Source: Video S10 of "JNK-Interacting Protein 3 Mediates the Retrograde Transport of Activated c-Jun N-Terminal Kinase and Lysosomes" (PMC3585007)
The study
The authors image axonal transport in living, intact zebrafish, in the long sensory axons of the posterior lateral line (pLL) nerve, and ask what the scaffold protein Jip3 (JNK-interacting protein 3) does in it.

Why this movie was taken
It is a two-cargo imaging test in a wildtype larva at 3 days post-fertilization. Plasmids injected into the zygote drive expression in a few neurons from a neurod promoter. Lamp1-EGFP (green) marks lysosomes; Jip3-mCherry (red) reports Jip3. The two channels were taken sequentially, not simultaneously, on a confocal microscope (methods: 2-3 frames per second), so a fast particle may be slightly offset between channels. Panels: merge (top), Lamp1-EGFP alone (middle), Jip3-mCherry alone (bottom). Coloured arrowheads were added by the authors to point out individual particles. Scale bar 10 µm. The printed clock runs from 0 to about 138.7 s. Anterograde means away from the cell body, retrograde towards it; in the paper's other movies with a stated orientation anterograde is left to right, but this caption does not state it.

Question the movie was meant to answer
How do Lamp1 and Jip3 particles behave in this axon, in which directions do they move, and do they travel together or separately?

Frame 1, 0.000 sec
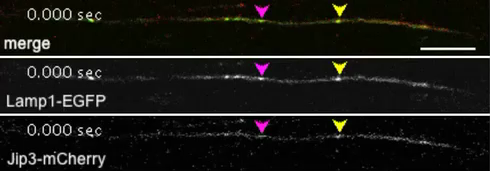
A single pLL sensory neuron is carrying Lamp1-positive organelles and Jip3 along its axon, with about 75 µm of it in view in a living larva. In vertebrate axons generally, microtubules point their plus ends away from the cell body, so kinesins drive cargo outward and dynein brings it back. Late endosomes and lysosomes use both motors, and their return lets worn material be degraded near the soma. Lamp1 labels this whole family of organelles, not only fully degradative lysosomes. Jip3 is a scaffold that, in other work, binds kinesin-1, dynein-dynactin components and JNK, so it could couple lysosomes to a motor. The test is whether Jip3 rides with them, and in which direction.

At the start, the axon holds several discrete Lamp1 organelles against a fainter continuous signal, probably small or unresolved carriers. Two marked organelles lie about 14 µm apart. Jip3 is dimmer and grainier along the same axon, with weak signal at both marked organelles, somewhat clearer at the one farther along toward the scale-bar end. This overlap is only suggestive, because Jip3 lines much of the axon and the speckle is close to noise. Joint movement would be much stronger evidence of association; one frame cannot show motion or direction.

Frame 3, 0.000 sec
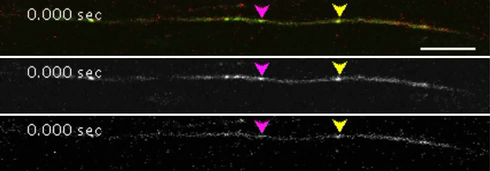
The axon has had no time to change: the clock still reads zero, and both marked Lamp1 organelles and the Jip3 signal along the axon sit exactly where they were. This is the same opening moment held on screen, so the organelles' stillness says nothing about whether they are paused, tethered or about to move. It also adds no second sample of the weak Jip3 signal at the two organelles, so that overlap remains only suggestive.

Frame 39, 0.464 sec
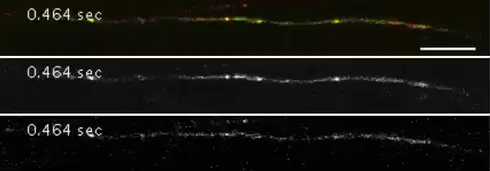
Both marked Lamp1 organelles seem to have begun moving the same way, away from the scale-bar end: the one farther from that end by about 0.4 µm, the other by about 0.2 µm. That suggests roughly 0.5 to 0.8 µm/s, within the range of microtubule motors, though steps this small are near the measurement limit. Other bright Lamp1 organelles, including one about 6 µm ahead of the leading marked organelle, stay put, so a drift of the whole axon is unlikely and probably only some organelles are being driven.

Jip3 is again concentrated at both organelles and lies at their new positions. This second sample strengthens the earlier overlap, but Jip3's grain elsewhere still changes between frames, so co-transport is not yet secure. If the axon is oriented as in the paper's other movies, this direction is retrograde and dynein would be the likely motor.

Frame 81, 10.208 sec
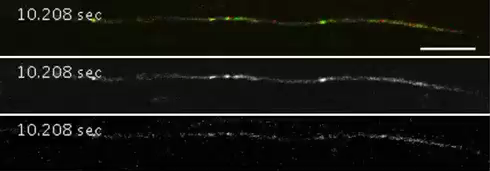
The neuron drives both marked organelles away from the scale-bar end in runs broken by pauses, confirming the direction inferred from their first small steps. The trailing one covers about 2 µm in the first 3 s (roughly 0.7 µm/s), then nearly stops. The leading one moves about 1.7 µm, pauses for 2 to 3 s, then runs about 7 µm from 4.6 to 8.4 s at 1.8-2 µm/s, straight through a resting Lamp1 pair. Its track appears between the two members as well as beyond them, so this is passage rather than release of a parked organelle. It then pauses again to 10.2 s.

Jip3 travels with both: it keeps pace with the trailing organelle and reappears with the leading one beyond the pair, making co-transport much more convincing. Jip3 also marks a stationary organelle, so its presence is not enough for movement. Pausing may reflect motor detachment, opposing kinesin or an obstacle; the frames cannot separate these.

A fainter Lamp1 carrier runs the same way near the scale-bar end, so more cargo moves than the marked pair.

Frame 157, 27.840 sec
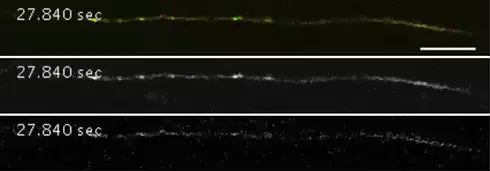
The neuron restarts the paused trailing organelle and carries it about 10 µm farther in the same direction, so the pause was not a lasting stop. It averages about 0.55 µm/s, slowing to about 0.35 µm/s near 16-22 s and reaching about 0.9 µm/s at the end. It never visibly reverses, which fits one dominant motor team, probably dynein if this direction is retrograde. Jip3 stays with it, sometimes faintly, so the weak signal at 10.2 s was more likely noise than Jip3 loss.

The leading organelle runs on for another 20 µm, at about 1.7 µm/s with a pause near 16-18 s, and reaches the far end by 26 s. Jip3 is on it along this route, making it a second co-transported carrier.

A faint Lamp1 carrier travels the opposite way, leaving the far end at about 20 s and covering roughly 10 µm at 1.3 µm/s, with weak Jip3. Both directions therefore run at once, probably on kinesin and dynein. The resting pair slowly draws together into one spot, and the organelle near the far end stays parked.

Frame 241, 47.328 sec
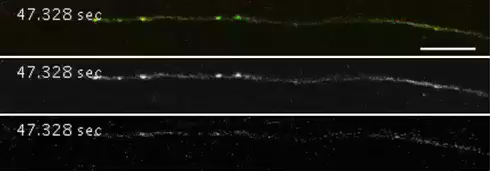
The neuron drives the trailing Lamp1 organelle about 9 µm farther in the same direction, past the midway resting organelles. It approaches at about 0.5 µm/s, slows to roughly 0.3 µm/s beside them, overlaps them by 41 s, then emerges beyond at 44 s and speeds up to about 0.7-0.8 µm/s. The resting signal stays in place, so parked organelles do not block the track. Crowding may slow the motors, but one passage cannot prove it. Jip3 is on the organelle during its approach and on the one that emerges, while the resting signal is relatively Jip3-poor. This favours passage over an exchange, with Jip3 associated through slowing and reacceleration.

The opposite-moving carrier continues too. It covers about 12 µm at roughly 1.0-1.1 µm/s to the same midway site by 39 s, and a faint Lamp1 carrier, probably the same one, emerges on the scale-bar side by 43 s and runs about 6 µm at 1.5 µm/s. Jip3 is weak on it before the site and within the grain after. Carriers thus cross the same parked site from both sides, probably on different motors.

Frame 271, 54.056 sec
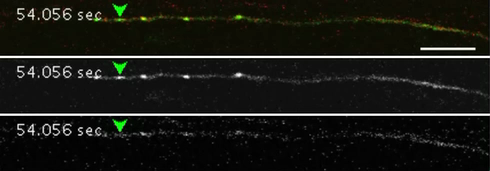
The neuron now moves the Jip3-positive Lamp1 organelle faster once it is clear of the midway resting ones. It covers about 6 µm in 6.7 s (roughly 0.9 µm/s), peaking near 1.1 µm/s, with no stop or reversal. The slower passage beside the resting organelles fits local crowding, though varying motor engagement would look similar. Jip3 remains at the organelle's new position, extending the co-transport over a long distance, probably on dynein if this direction is retrograde. Jip3 is also clear on the organelle still parked about 8 µm ahead, so bound Jip3 alone does not launch movement.

The authors now mark a small Lamp1 organelle farther along. It left the far end at about 52 s and has come roughly 2 to 3 µm toward the scale-bar end, where it overlaps a weak resting spot. Jip3 there is little above the grain, so it is probably marked as a Lamp1 carrier going the other way with little Jip3.

The earlier opposite-moving carrier runs another 11 µm at about 1.7 µm/s, with no Jip3 above the grain, probably on kinesin.

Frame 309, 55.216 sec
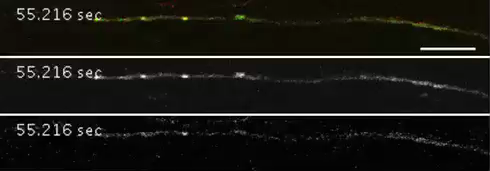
The Jip3-positive Lamp1 organelle has almost stopped. It gains only about 0.2 to 0.4 µm in 1.2 s (roughly 0.2-0.3 µm/s), down from about 0.9 µm/s, although it is now well clear of the resting organelles. Crowding by those organelles therefore cannot explain every slowdown, and motor detachment, opposing kinesin or an unseen obstacle are all possible. Jip3 is distinct on it as it slows, so braking does not obviously require losing the scaffold. The Jip3-positive organelle ahead is still parked.

The small marked Lamp1 organelle keeps moving toward the scale-bar end, opposite to the co-transported ones. It leaves the weak resting spot where it was marked and spreads into a fainter signal about 1.3 µm on (roughly 1.1 µm/s), continuing the path it followed before being marked. Kinesin is the likely motor if the other direction is retrograde. Jip3 under it is grainy and not clearly concentrated, so this carrier has little of the scaffold compared with the larger one.

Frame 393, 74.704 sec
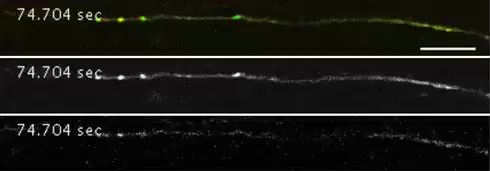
The neuron carries the Jip3-positive Lamp1 organelle onward in the same direction, so its near-stop was another brief slowdown. It creeps at about 0.3 µm/s until 62 s, speeds up, overlaps the parked organelle at 68-71 s, and is 4 µm beyond it by 74.7 s with its Jip3. Passage without slowing weakens crowding as a general brake. The parked organelle keeps its Lamp1, but its Jip3 is about a third weaker afterwards; transfer, exchange or noise could explain that.

The marked carrier runs the other way throughout, past the parked organelle at 58 s, past the mover at 62 s and through the midway site at 71 s. It covers about 27 µm at 1.4-1.6 µm/s, probably on kinesin, with Jip3 weak relative to its Lamp1.

The earlier opposite-moving carrier pauses from about 57 to 66 s, then runs 13 µm at roughly 1.6 µm/s toward the scale-bar end, this time with Jip3 above the grain. Jip3 is therefore not strictly confined to one direction. The midway organelle itself shifts about 1.8 µm toward the scale-bar end and returns by 70 s, so resting organelles are not rigidly fixed.

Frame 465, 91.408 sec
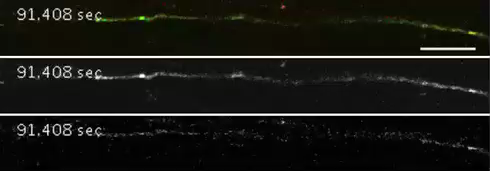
The neuron brings the Jip3-positive Lamp1 organelle to another resting Lamp1 organelle near the far end at about 0.7 µm/s, overlapping it by 80 s. A Lamp1 track emerges beyond and continues about 4 µm by 86 s, so passage is likelier than docking, although part of the axon is hidden there.

A second return carrier enters from the scale-bar end at about 75 s. It covers some 23 µm by 91 s, mostly near 1.5 µm/s, then slows. Jip3 is clear on it to about 81 s and weaker after. A third, with concentrated Jip3, enters at about 90 s and has moved roughly 2 µm by 91.4 s. Co-transport away from the scale-bar end is therefore a repeated behaviour, probably dynein-driven return.

The carrier marked earlier keeps going the other way, another 28 µm at about 1.7 µm/s, crossing the second return carrier near 87 s without stopping. Jip3 on it is weak. The two can pass on one axon, which suggests separate microtubules or room to sidestep. The midway and nearer far-end organelles stay parked.

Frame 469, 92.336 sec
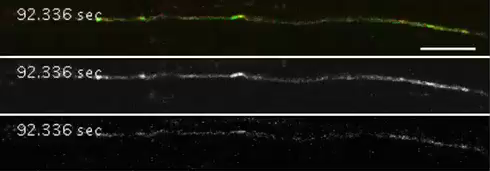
The neuron carries the newly entered Lamp1 organelle along the same route as the earlier return carriers. Away from the scale-bar end, it covers about 1.2 to 1.5 µm in 0.93 s (roughly 1.3-1.6 µm/s), in two successive steps. Jip3 overlaps it at each position, though less sharply by the end, when the signal is near the grain. Co-transport therefore continues, and dynein is again the likely motor if this direction is retrograde. The speed exceeds most of the first slow organelle's run.

About 7 to 8 µm ahead, the long-running opposite carrier advances about 1.4 µm toward it, at the pace it has held for tens of micrometres, so the two are closing head-on. It remains relatively Jip3-poor. The preceding return carrier, farther along, is almost stationary in this second, so carriers of the same direction start and stop independently. The resting organelles hold their places, so the axon itself is not drifting.

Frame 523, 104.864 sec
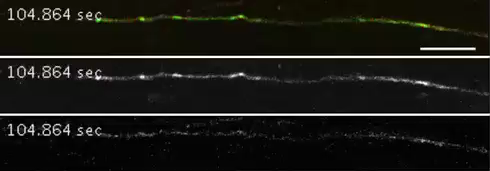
The neuron sends Lamp1 organelles along the return route one after another while others travel outward. The recently entered organelle runs about 19 µm away from the scale-bar end at 1.5-1.8 µm/s, slowing to roughly 0.9 µm/s in the last 2 s. Jip3 advances with it, clearly at 94-101 s, then is harder to separate from the grain. A follower enters by 98-99 s and moves at roughly 1.8 µm/s, with Jip3 distinct on it at 104.9 s. The carrier ahead of both ends its pause at about 95 s and runs 16 µm at 1.6 µm/s with faint Jip3. All outpace the slow first carrier, so speed is not set by Jip3's presence alone.

The long-running opposite carrier crosses the entering organelle near 94-95 s and leaves toward the scale-bar end by 97 s. Another emerges from the far end at about 95-97 s and covers some 14 µm at 1.8 µm/s, passing a resting organelle. Weak Jip3 moves with it, about half as much relative to Lamp1 as on the strongest return carrier here. Kinesin-driven outward cargo is thus probably Jip3-poor rather than Jip3-free.

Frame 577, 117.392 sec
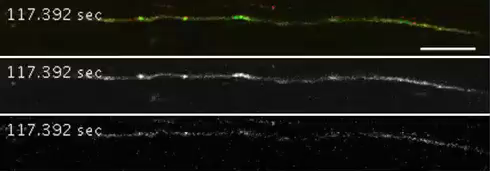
The neuron keeps both lanes busy. The carrier heading away from the scale-bar end runs about 21 µm in 12.5 s, near 1.6-1.8 µm/s, reaching the midway resting organelle, with faint Jip3. Its follower slows at 111-113 s, then resumes at about 1.5 µm/s. The return carrier ahead of them passes the midway site near 107 s and stops about 10 µm beyond it from 115 s. Such long runs suggest sustained motor engagement, probably dynein if this direction is retrograde.

The earlier opposite carrier runs about 20 µm at roughly 1.6 µm/s, passing the midway site at 112-113 s and then meeting the incoming return carrier without stopping. Weak Jip3 is with it until the site.

Another outward carrier leaves the far end at about 107 s and covers some 16 µm at 1.55 µm/s. Jip3 moves with it from its first few micrometres, and is as strong relative to its Lamp1 as on the best return carriers. Jip3 therefore also rides outward on some organelles, probably beside kinesin, whether or not it drives them.

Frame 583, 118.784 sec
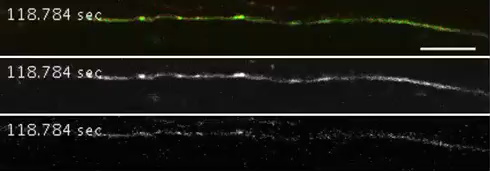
The neuron lets an outward and a return Lamp1 carrier cross between the far and midway resting organelles. Their merged spot stretches, then resolves into two: one about 2.4 µm nearer the scale-bar end, continuing the outward carrier's run at roughly 1.7 µm/s, the other about 0.9 µm the other way, as the paused return carrier restarts. Both were tracked into this spot from opposite sides, so crossing fits better than fission. Jip3 signal lies near both, as before they met.

At the midway resting organelle, the return carrier that has just arrived overlaps the parked Lamp1. A Jip3 spot enters on the scale-bar side and slides about 1.5 µm across it in under a second, so the Jip3-bearing carrier is probably still moving through rather than docking, even though no separate Lamp1 spot has emerged yet.

Back toward the scale-bar end, the next return carrier moves about 1.2 µm, and the other outward carrier about 2.6 µm toward it.

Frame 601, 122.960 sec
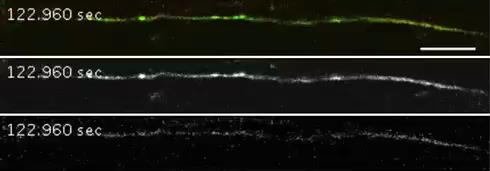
The neuron moves the Jip3-bearing return carrier out of the midway resting organelle. A Lamp1 spot separates from it by about 119.7 s and reaches roughly 5 µm beyond by 123 s (about 1.2 µm/s), leaving the parked organelle behind. It keeps the slope of the incoming track, somewhat slower than the 1.6-1.8 µm/s of its approach, so this is passage with mild slowing rather than a stop and restart. Jip3 accompanies the emerging carrier over this distance.

The other return carrier travels about 7 µm (about 1.7 µm/s) into the resting organelle nearer the far end, with some Jip3. The Jip3-positive outward carrier it crossed advances more slowly to about 122 s, then meets the emerging return carrier and is hidden by it.

On the scale-bar side, the other outward carrier runs about 7 µm at roughly 1.8 µm/s and crosses the next return carrier near 120-121 s. Both continue on their own sides of the meeting, so opposing carriers again pass each other. Weak Jip3 moves with the outward one, probably on kinesin if this is anterograde.

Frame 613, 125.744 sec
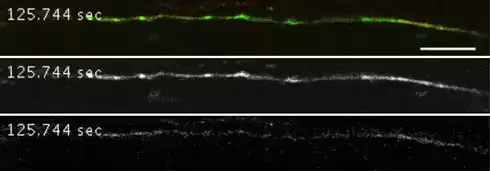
The neuron carries the return organelle straight past the resting one near the far end. Lamp1 signal stretches from the resting organelle at 123.4 s, then separates and ends about 5 µm beyond it, averaging near 1.7 µm/s, its approach speed. This favours passage without stopping over docking, though handoff to another organelle is possible. The carrier that left the midway organelle advances about 1.5 µm, then nearly stops by 124.4 s.

Toward the scale-bar end, two Lamp1 carriers diverge after their crossing. The outward one runs 5 to 6 µm toward that end at about 1.9-2 µm/s, extending its long run. The other sharpens from diffuse signal and moves 2 to 3 µm along the return route (roughly 0.7-1 µm/s). Opposite motion without visible axon drift fits motors chosen per organelle, probably kinesin and dynein. A third, faint Lamp1 carrier appears on the scale-bar side of the midway organelle by about 125 s; it is probably the other outward carrier, now through that site.

Jip3 overlaps these only weakly in this stretch, near the grain, so direction is clearer than Jip3 content.

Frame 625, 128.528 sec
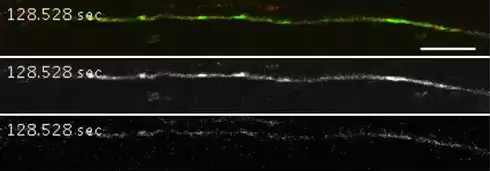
The neuron keeps the fast Lamp1 carrier going toward the scale-bar end, another 5 µm at about 1.8 µm/s with no visible stop. It has now come roughly 55 µm from the far end since about 95 s, past two resting sites and several return carriers, so its motors, probably kinesin if this is anterograde, stay engaged for very long stretches. The carrier is strongly Lamp1-positive. Jip3 is weak along its path and becomes more concentrated on it from about 127 s, so it carries some scaffold, though less relative to Lamp1 than the strongest return carriers. The fainter outward carrier beyond the midway organelle advances about 5 µm at 1.7 µm/s.

Return carriers move more unevenly. The one that had sharpened from diffuse signal creeps on by only about 1 µm. The one stalled just beyond the midway resting organelle drifts back slightly, then restarts, moving about 1 µm mostly in the last second. The carrier past the far resting organelle continues to the obscured end and is lost there by about 128 s.

Resting organelles hold position.

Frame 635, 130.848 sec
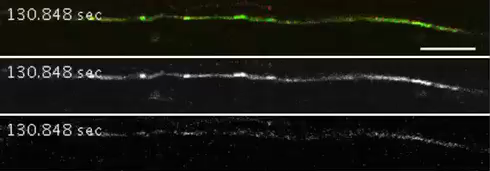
The neuron re-accelerates both slow return carriers almost together. The one beyond the midway resting organelle gains little in the first second, then about 2.2 to 2.7 µm in the next 1.4 s (roughly 1.6-2 µm/s). Jip3 gathers on it at successive positions as it speeds up, clear co-transport in this late stretch. The carrier that had been creeping toward the midway organelle also moves 2.5 to 3 µm, but its Jip3 is hard to separate from the grain. Their slow phases were therefore temporary; probably dynein teams re-engaged, if this direction is retrograde. The shared timing may be chance.

The strong outward Lamp1 carrier advances about 5 µm, averaging 2 µm/s, although its stretched signal makes step-by-step speeds unreliable. Jip3 moves with it here, even against the Jip3-rich axon around it, so this is outward co-transport, with less Jip3 per Lamp1 than on the leading return carrier. The faint outward carrier gains about 3 µm and crosses the creeping return carrier. The midway and far resting organelles keep their places, so transport is still selective.

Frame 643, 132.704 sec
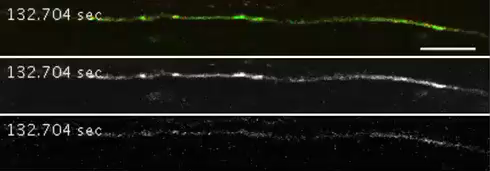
The neuron keeps both transport directions running. The return carrier past the midway resting organelle advances at every sample, about 2 µm in 1.9 s (roughly 1.1 µm/s), so its restart was sustained. Some Jip3 overlaps it, most clearly as it ends about 6 µm short of the far resting organelle, extending the co-transport. The following return carrier also gains about 2 µm and closes on the midway organelle, but its Jip3 cannot be singled out. Dynein remains the likely motor for both if this direction is retrograde.

The strong outward Lamp1 carrier advances another 3 to 3.5 µm (about 1.8 µm/s), bringing its run to roughly 63 µm, probably on well-engaged kinesin. Jip3 overlaps it near 131.3-131.8 s, and taken over several seconds it follows the carrier's line rather than staying behind, so brief chance overlap no longer explains it. It remains modest for so bright a Lamp1 signal. A fainter outward carrier also gains about 2.5 µm. A Lamp1 signal behind the strong one barely shifts, further evidence against axon drift.

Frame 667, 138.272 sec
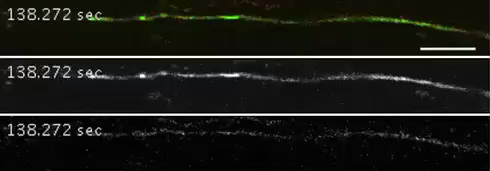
The neuron brings the following return carrier to the midway resting organelle, and about 2 s later cargo moves on. The carrier closes the gap, merges by about 135 s, and Jip3 is concentrated there. After 136.4 s, the Lamp1 signal extends about 2 µm farther along the return route. Because its trailing edge also shifts, this could be passage, or the parked organelle being set in motion. The leading return carrier moves about 2 µm, then slows to a near-stop and dims by a bend about 4 µm short of the far resting organelle.

The strong outward carrier advances another 5 µm by 135.5 s with Jip3 still on its line, then dims but can be followed almost to the edge of view, ending a run of about 72 µm. A faint outward carrier gains some 7 µm.

Overall, Lamp1 moves both ways. Jip3 accompanies every well-followed return carrier and is strongest on the first two. Outward carriers mostly have less Jip3, but not none, and one at 107-121 s was as Jip3-rich as the best return carriers. Jip3 on parked organelles shows that presence alone does not trigger transport.

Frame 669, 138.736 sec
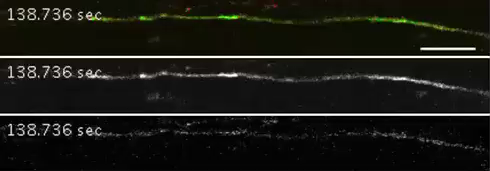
The neuron shows no clearly new transport event in this last 0.46 s, a step in which even its fastest carriers would cover only about 0.9 µm. At the midway resting organelle, the Lamp1 signal reaches roughly 0.5 µm farther along the return route, and its trailing edge shifts slightly too. That fits cargo continuing onward at about 1 µm/s, but it is close to frame-to-frame flicker and still cannot separate passage of the arriving carrier from the parked organelle being set in motion.

The leading return carrier is still faintly visible at the bend about 4 µm short of the far resting organelle, so it has stopped or almost stopped there rather than reached that organelle.

Jip3 remains grainy along the axon, with no spot securely assignable to either site in one step. The movie therefore ends with its main evidence unchanged: Jip3 co-transport is strongest in one direction, probably retrograde, while outward Lamp1 carriers mostly carry less Jip3 and at least one carried it clearly.

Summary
The neuron moves Lamp1 organelles (late endosomes and lysosomes) both ways along its axon while leaving others parked. Travel away from the scale-bar end is probably retrograde and dynein-driven, the reverse anterograde and kinesin-driven: in the authors' Lamp1-DLIC movie, the organelle marked anterograde moves toward the scale-bar side and the one marked retrograde moves the other way.

Five return carriers can be followed clearly. The leading marked one crosses the view by 26 s (runs of 1.7-2 µm/s). The trailing one takes 79 s over about 44 µm at 0.55 µm/s. Others enter at about 75, 90 and 98 s and mostly run at 1.3-1.8 µm/s. Outward carriers leave the far end at about 20, 52, 95 and 107 s. The second and third cover about 70 µm each, near 1.5-1.7 µm/s. The first pauses at 57-66 s. Carriers cross each other and pass the parked organelles repeatedly. Those largely hold their places, though the midway one shifts about 2 µm and back at 55-70 s, so the axon is not drifting.

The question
Lamp1 moves in both directions. Jip3 travels with Lamp1 on every well-followed return carrier: strongly on the two marked ones and the one entering at 90 s, more weakly on the other two. On outward carriers Jip3 is usually lower relative to Lamp1, about half that of the strong return carriers on the two longest runs (52-97 and 95-138 s); part of so weak a signal could be bleed-through between channels. It is not absent, however: the outward carrier at 107-121 s has as much Jip3 per Lamp1 as the best return carriers, and the one restarting at 66 s also has it. So Jip3 and Lamp1 often travel together, with a retrograde bias rather than strict separation. That fits work showing that JIP3 can recruit and activate both kinesin-1 and dynein-dynactin [PMC13499124; PMC9799976]. I followed no Jip3 particle moving without Lamp1, but a faint one could be missed.

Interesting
1. Return carriers differ in pace, and the slowest, the trailing marked one, is also the brightest in both Lamp1 and Jip3. Cargo size or the balance of motors may therefore set speed more than Jip3 amount. Confidence is moderate, as few carriers were followed. Test with many kymographs scored for Lamp1 and Jip3 intensity and dynein.

2. Moving carriers mostly pass parked organelles, sometimes slowing (0.3 µm/s near 35-41 s) and sometimes not (68-75 s, 101 s, 123 s), and opposing carriers cross. Parked sites are thus not roadblocks; they may be tethered organelles or microtubule ends. Passage is fairly certain, physical contact unknown. Test by photoconverting parked Lamp1, imaging microtubule ends, and correlative electron microscopy.

3. Outward carriers differ in Jip3. In cultured neurons, only returning lysosomal vesicles are acidic and proteolytic [PMC12776041], so Jip3-poor outward Lamp1 carriers may be immature, and the Jip3-rich one might be delivering the scaffold for later return trips. Confidence is low, with one strong example. In young axons of the same nerve, Jip3 moved with Ret51 only retrogradely [PMC6718271], so cargo identity may matter. Test with simultaneous imaging of Jip3, Lamp1 and an acidity marker.

